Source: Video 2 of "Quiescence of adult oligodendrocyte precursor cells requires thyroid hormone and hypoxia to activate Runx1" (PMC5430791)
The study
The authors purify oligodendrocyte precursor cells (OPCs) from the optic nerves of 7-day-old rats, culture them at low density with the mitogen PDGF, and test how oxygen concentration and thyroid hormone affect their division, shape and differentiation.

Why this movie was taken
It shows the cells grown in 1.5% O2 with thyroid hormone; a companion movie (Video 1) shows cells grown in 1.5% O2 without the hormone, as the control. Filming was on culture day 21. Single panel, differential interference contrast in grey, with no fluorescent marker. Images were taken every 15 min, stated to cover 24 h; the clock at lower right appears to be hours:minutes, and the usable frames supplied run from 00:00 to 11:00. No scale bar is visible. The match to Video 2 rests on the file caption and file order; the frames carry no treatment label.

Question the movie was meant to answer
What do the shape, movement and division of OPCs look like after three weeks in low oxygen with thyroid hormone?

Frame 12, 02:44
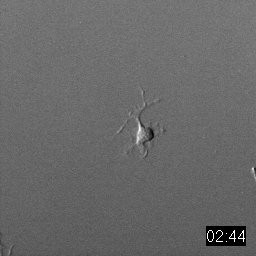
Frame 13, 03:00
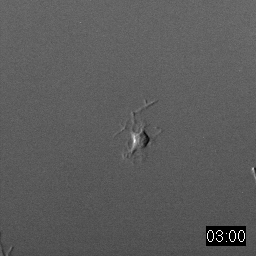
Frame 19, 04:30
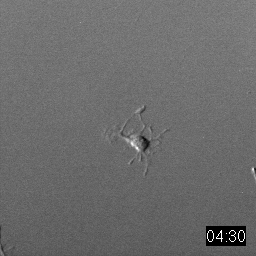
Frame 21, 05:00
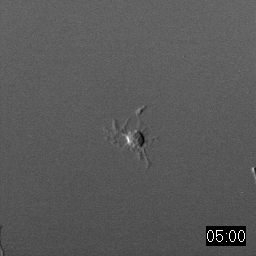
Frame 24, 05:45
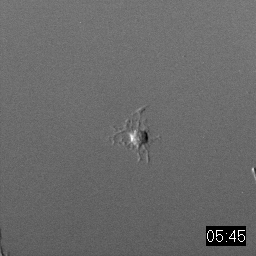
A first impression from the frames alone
The new leading process re-extends along the line of an old tail arm. Seen: at 03:00 the surviving arm of the Y-shaped tail is a straight strand. It shortens to a club that stays near one place until about 06:15. At 06:45 the arm that extends from it lies almost exactly on the 03:00 line and ends close to the old 03:00 tip. That arm descends from the side arm of 01:44-02:30, which lay on roughly the same line. So the front chosen after the pause is probably not a fresh direction. Inference: either a tether too thin to see persisted and was refilled, or residual adhesions or matrix guided regrowth. The background does not explain directional memory lasting more than three hours.

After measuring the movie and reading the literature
Cell arm regrows from a remaining stub
In one brain support-cell precursor, one thin arm regrew along its earlier line after about three hours, but the base of that arm had stayed on the line throughout and the cell body then moved off steeply away from it, so a long-lasting memory of direction is not needed.

The cause of this regrowth cannot be tested on these frames, and only one event in one cell was seen. What can be settled is whether a hidden memory of direction is needed.

The first reader noticed that the cell withdrew a tail arm and more than three hours later put one out along the same line. The pixels bear this out. The field does not drift, and between frame 13 (03:00) and frame 28 (06:45) the strands differ by at most 0.9 px and 0.7 degree.

The meaning changes when the parts of the arm are followed separately. The inner part is visible in 17 of 17 frames from 12 to 28; only about 10 px at the outer end disappears, in 12 of 12 frames from 16 to 27. A stub was always there to grow from. Extended straight, the stub of frame 27 predicts the new strand within 0.6 px, but stubs of frames 22-26 miss by up to 3.7 px, so straight growth is sufficient but not proven.

A twelve-frame average of the empty outer stretch shows no residue; a faint signal nearer the tip is readily explained by the tip's own movement. Finer fibres would be missed.

Does the cell reuse old lines in general? After 3 h, reuse exceeds rotated controls only near persisting stubs, not away from them, at three distance limits. Planted reuse in 30% of frames is detected, in 10% it is not, so rare reuse stays open. In Video 3 two cells do show reuse away from stubs at 1 h, but not significantly at 2-3 h. One Video 1 cell, without hormone, also shows near-stub reuse at 1-2 h; its far group is too small to judge. Tested on its own, frame 28 is not specific against small rotations.

The claim that the chosen front followed the old line does not hold beyond 06:45. By frames 29-30 the arm forks; the steep fork becomes the leading process and the cell body moves at 74-90 degrees, while the line is at 28-29 degrees.

The source paper uses the movie only to say such cells are less motile; the text passages, Figs 2, 3 and 7 and supplement passages examined do not mention retracing. The nearest paper opened already lists regrowth along remnants, and keeping the old neurite as a branch, as fates of a retracted neurite. This is probably an ordinary retraction and regrowth of one branch.

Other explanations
1. Invisible membrane tether refilled (about 8%, my judgement). For: growth along retraction fibres is stated for neurites; faint z = 3.1 at x 150-153. Against: nothing on the outer stretch in a 12-frame average, while thin filaments on the same line gave z of about 4-5 in single frames 11-12. Fibres below DIC contrast remain possible.
2. Deposited matrix or adhesion footprint (about 8%, my judgement). For: footprints known in MDCK cells; PDL/fibronectin dish; the frame 30 point. Against: no far-from-stub reuse after 2-3 h in this cell, though rare reuse would be missed; the leading process left the line within 15-30 min. At 1 h two Video 3 cells do show far-from-stub reuse (CI 0.07 to 0.41 and 0.11 to 0.35), so a short-lived trace is possible there; faint processes dropping below threshold would look the same.
3. Chance (about 2%). For: the rotation test on frame 28 alone is not specific: 0.73 at zero, but 0.87 and 1.0 at +5 and +10 degrees (26 pixels), because old processes were dense there. Against: the 0.9 px fit over 15 px.
4. Drift, duplicated frames or dust: not supported.

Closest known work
Nearest: PMC3705140 (opened in passages). It lists the fates of a neurite after growth-cone collapse: re-growth along neurite remnants (retraction fibres), outgrowth in a new direction, or a combination where the former neurite is kept as a branch. Same: retraction, regrowth, then a new direction with the old arm as a side branch. Differs: neuronal cells, minutes. Left as new: one example in an OPC over about 3 h, with a visible stub.
PMC8257581 (opened in passages): MDCK cells leave long-lived fibronectin/laminin footprints that attract them back. Differs: whole-cell motion on patterns, conditioned-substrate tests.
PMC10431708 (opened in passages): fibroblast membrane tracks last days and steer cancer cells; removing the tracks removed the effect. Differs: cell types, tracks imaged.
PMC3648797 (opened in passages): OPC soma swelling before accelerated migration; passages read do not address retracing.
PMC7614879 (abstract opening only): retraction fibres as memory of interphase through mitosis.
PMC7642122 (abstract opening only): leading-process branching in interneurons.

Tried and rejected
Shift-based test: blobby segmentation, overlap falls smoothly with shift; not used. Unsplit rotation test: excess at zero after 1-2 h in the main cell and two Video 3 cells; at 3 h the main cell is just above rotations (0.228 against 0.162, CI 0.006 to 0.129), not after removing frames 28-30 (CI -0.02 to 0.12), nor in Video 3; with a 24-frame history the main cell is not significant at 2 or 3 h. First stub split had a coding error; replaced by a check. Video 1: first attempt merged trackers; repeated on one cell, frames 36-70: near-stub excess at 1 and 2 h (CI 0.06 to 0.36; 0.006 to 0.18) but not at 3 h; far group 52-191 pixels, 3 h CI 0.00 to 0.31, too few to judge. The tip finder undercounts forked or thin frames (11, 12, 29).

